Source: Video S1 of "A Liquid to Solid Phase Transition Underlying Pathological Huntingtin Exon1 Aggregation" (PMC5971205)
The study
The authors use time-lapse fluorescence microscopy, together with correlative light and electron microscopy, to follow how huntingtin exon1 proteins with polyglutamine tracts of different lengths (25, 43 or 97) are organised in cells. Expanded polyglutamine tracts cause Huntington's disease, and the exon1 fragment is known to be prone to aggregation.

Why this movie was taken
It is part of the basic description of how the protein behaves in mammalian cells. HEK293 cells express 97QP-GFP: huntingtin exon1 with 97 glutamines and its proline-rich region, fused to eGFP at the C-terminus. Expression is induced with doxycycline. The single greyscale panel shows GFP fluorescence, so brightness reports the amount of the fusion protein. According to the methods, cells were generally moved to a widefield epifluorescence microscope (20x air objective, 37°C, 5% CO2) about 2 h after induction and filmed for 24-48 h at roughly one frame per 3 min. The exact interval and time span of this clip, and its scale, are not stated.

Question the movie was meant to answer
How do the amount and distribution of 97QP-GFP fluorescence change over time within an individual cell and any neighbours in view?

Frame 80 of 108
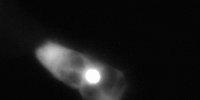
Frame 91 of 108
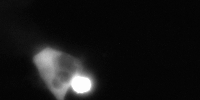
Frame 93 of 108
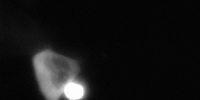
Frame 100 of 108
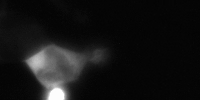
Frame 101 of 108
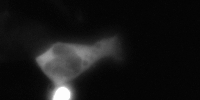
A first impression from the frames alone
One-cell switch from a dim assembly to an intense one, with a half-drained intermediate. Frames show: the assembly goes from modest contrast to saturated by frame 80. Her cytoplasm is only partly drained then, and is near background by frame 81 (81-90 are one held image). The sister's brightest cytoplasm is unchanged, so bleaching cannot explain it. Inference: a nucleated, probably more solid phase captures soluble chains. The intermediate at frame 80 means capture takes a finite, measurable time, so its rate could show whether diffusion or chain addition at the surface limits it. Capture was central to the study, so the novelty lies mainly in the kinetics.

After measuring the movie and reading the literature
Huntingtin clump suddenly soaks up its cell's protein
In one of two sister cells, an inherited faint clump of mutant huntingtin turns intensely bright while that cell's loose protein falls to about half in one image and almost nothing in the next, which is the event the authors made this movie to show and describe in its legend.

What cannot be shown comes first. No mass balance, leakage marker or test of solidity is possible for this cell, and the event is a single one: one of two daughters, in one movie, with one intermediate image.

The observation is real. After division the lower daughter inherits the dim assembly, whose peak stays at 204-230 over frames 70-79. Frame 80 has 135 saturated assembly pixels and frame 81 has 224. Over the same images her cytoplasm falls in one box from 126.8 to 71.1 to 2.8, and in another from 68.7 to 31.7 to 1.2. Box placement does not matter: across 117 shifted boxes the frame 80/79 ratio is 0.49-0.71. The remaining signal in frame 80 is not glare, because the same boxes are nearly empty in frame 81 beside an equally clipped, larger assembly. A blended frame fits poorly. The sister reads 181, 183, 168, so she does not halve in step, though she dips 8% in frame 81 and dims later while spreading. Frames 82-90 repeat frame 81.

The best reading is that a liquid-like assembly turned solid and took up soluble chains. Coincidence in time and place supports uptake. Nucleation and solidity rest on the authors' FRAP and EM of other cells. One measurement goes against a simple account: recorded light in the field falls about 21%. Clipping could hide the difference, but that is not shown, so some leakage remains possible.

The finding is not new. The Video S1 legend states that a dim assembly survives division, converts to a bright one and 'rapidly sequesters the cytoplasmic fluorescence in the affected cell'. The half-drained state, offered as the novelty, is published too: Figure S1A-B plots gradual draining in six cells over about an hour, and Figure S2A shows partly drained images. Figure S7 shows a yeast assembly in mid-conversion.

The kinetic use proposed does not work with this movie: one intermediate image, no time stamps, a saturated target. Mitosis between frames 60 and 65 would last only about 15 minutes at three minutes per frame, so the clip may be subsampled (inference). In yeast, PMC8368079 compares diffusion-limited with incorporation-limited growth and finds radius linear in time, as expected for the latter. Whether that holds for this mammalian switch may be open, but this movie adds no evidence. Low interest.

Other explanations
1. Leakage or cell death at the same moment, alone or with conversion (about 6%). For: the cell body becomes invisible, recorded light falls about 21%, no inert marker. Against: the assembly's clipped area grows 0, 135, 224 px as the cytoplasm falls, which leakage alone does not explain.
2. The cell retracts or leaves the frame (about 3%). For: cut by the bottom edge; visible area falls in frame 80 (1705 to 827 px above threshold, partly from the larger excluded disc). Against: intensity falls in all 117 shifted boxes (ratio 0.49-0.71) with the cell still in place, and the assembly stays where it was in frame 81.
3. Bleaching, exposure or focus change (<1%). For: the sister's box dips 8% from 80 to 81 and she dims later while spreading. Against: frame 80, where the lower cell has halved, shows the sister at 183 versus 181.
4. Frame 80 is a blend of 79 and 81 (<1%). Tested: a two-image fit to the lower cell gives R2 0.87 with weights 0.50 and 0.87, against 0.99 for a synthetic 50:50 blend with noise; the sister fits with weights 0.71 and 0.30 and rms residual 7.3. Her own synthetic control was not run.

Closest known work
Nearest: PMC5971205 (source; opened, passages and figures read). Same movie, event and interpretation, with draining plotted for six cells. Left as new: nothing established; only a test of what limits uptake, which this movie cannot supply.
- PMC8368079 (opened, passages read): yeast mHtt inclusions. It sets out the test the first reader proposes (cross-sectional area linear in time if diffusion-limited, radius linear if incorporation-limited) and reports radius linear in time. Differs: yeast, growth over hours, roughly constant cytoplasm; no dim-to-bright switch in the passages read.
- PMC3011017 (opened, passages read): in N2a cells soluble mHtt is mobile and inclusions are stable in FLIP. Differs: no single-cell switch in the passages read.
- PMC7394408 (search abstract only): hypothesises liquid-like aggregates that become rigid amyloid.
- PMC10825056 (search abstract only): a fluorescent tag alters Httex1 phase separation, a caveat.

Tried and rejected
- Mass balance: attempted; recorded light does not balance (loss exceeds gain), and clipping plus the frame edge leave it undecided.
- A rate or mechanism fit: only one partial frame lies between full and empty; 82-90 are a still.
- A precursor rise before frame 80: none seen (peaks 204, 204, 211 in 77-79).
- Glare as the source of frame 80's remaining signal: excluded by frame 81.
- Box placement and blended-frame artefacts: tested and not supported.
- Part of the a check script crashed on an empty mask (frame 91 on); those frames were redone in a check and its radial profile dropped.

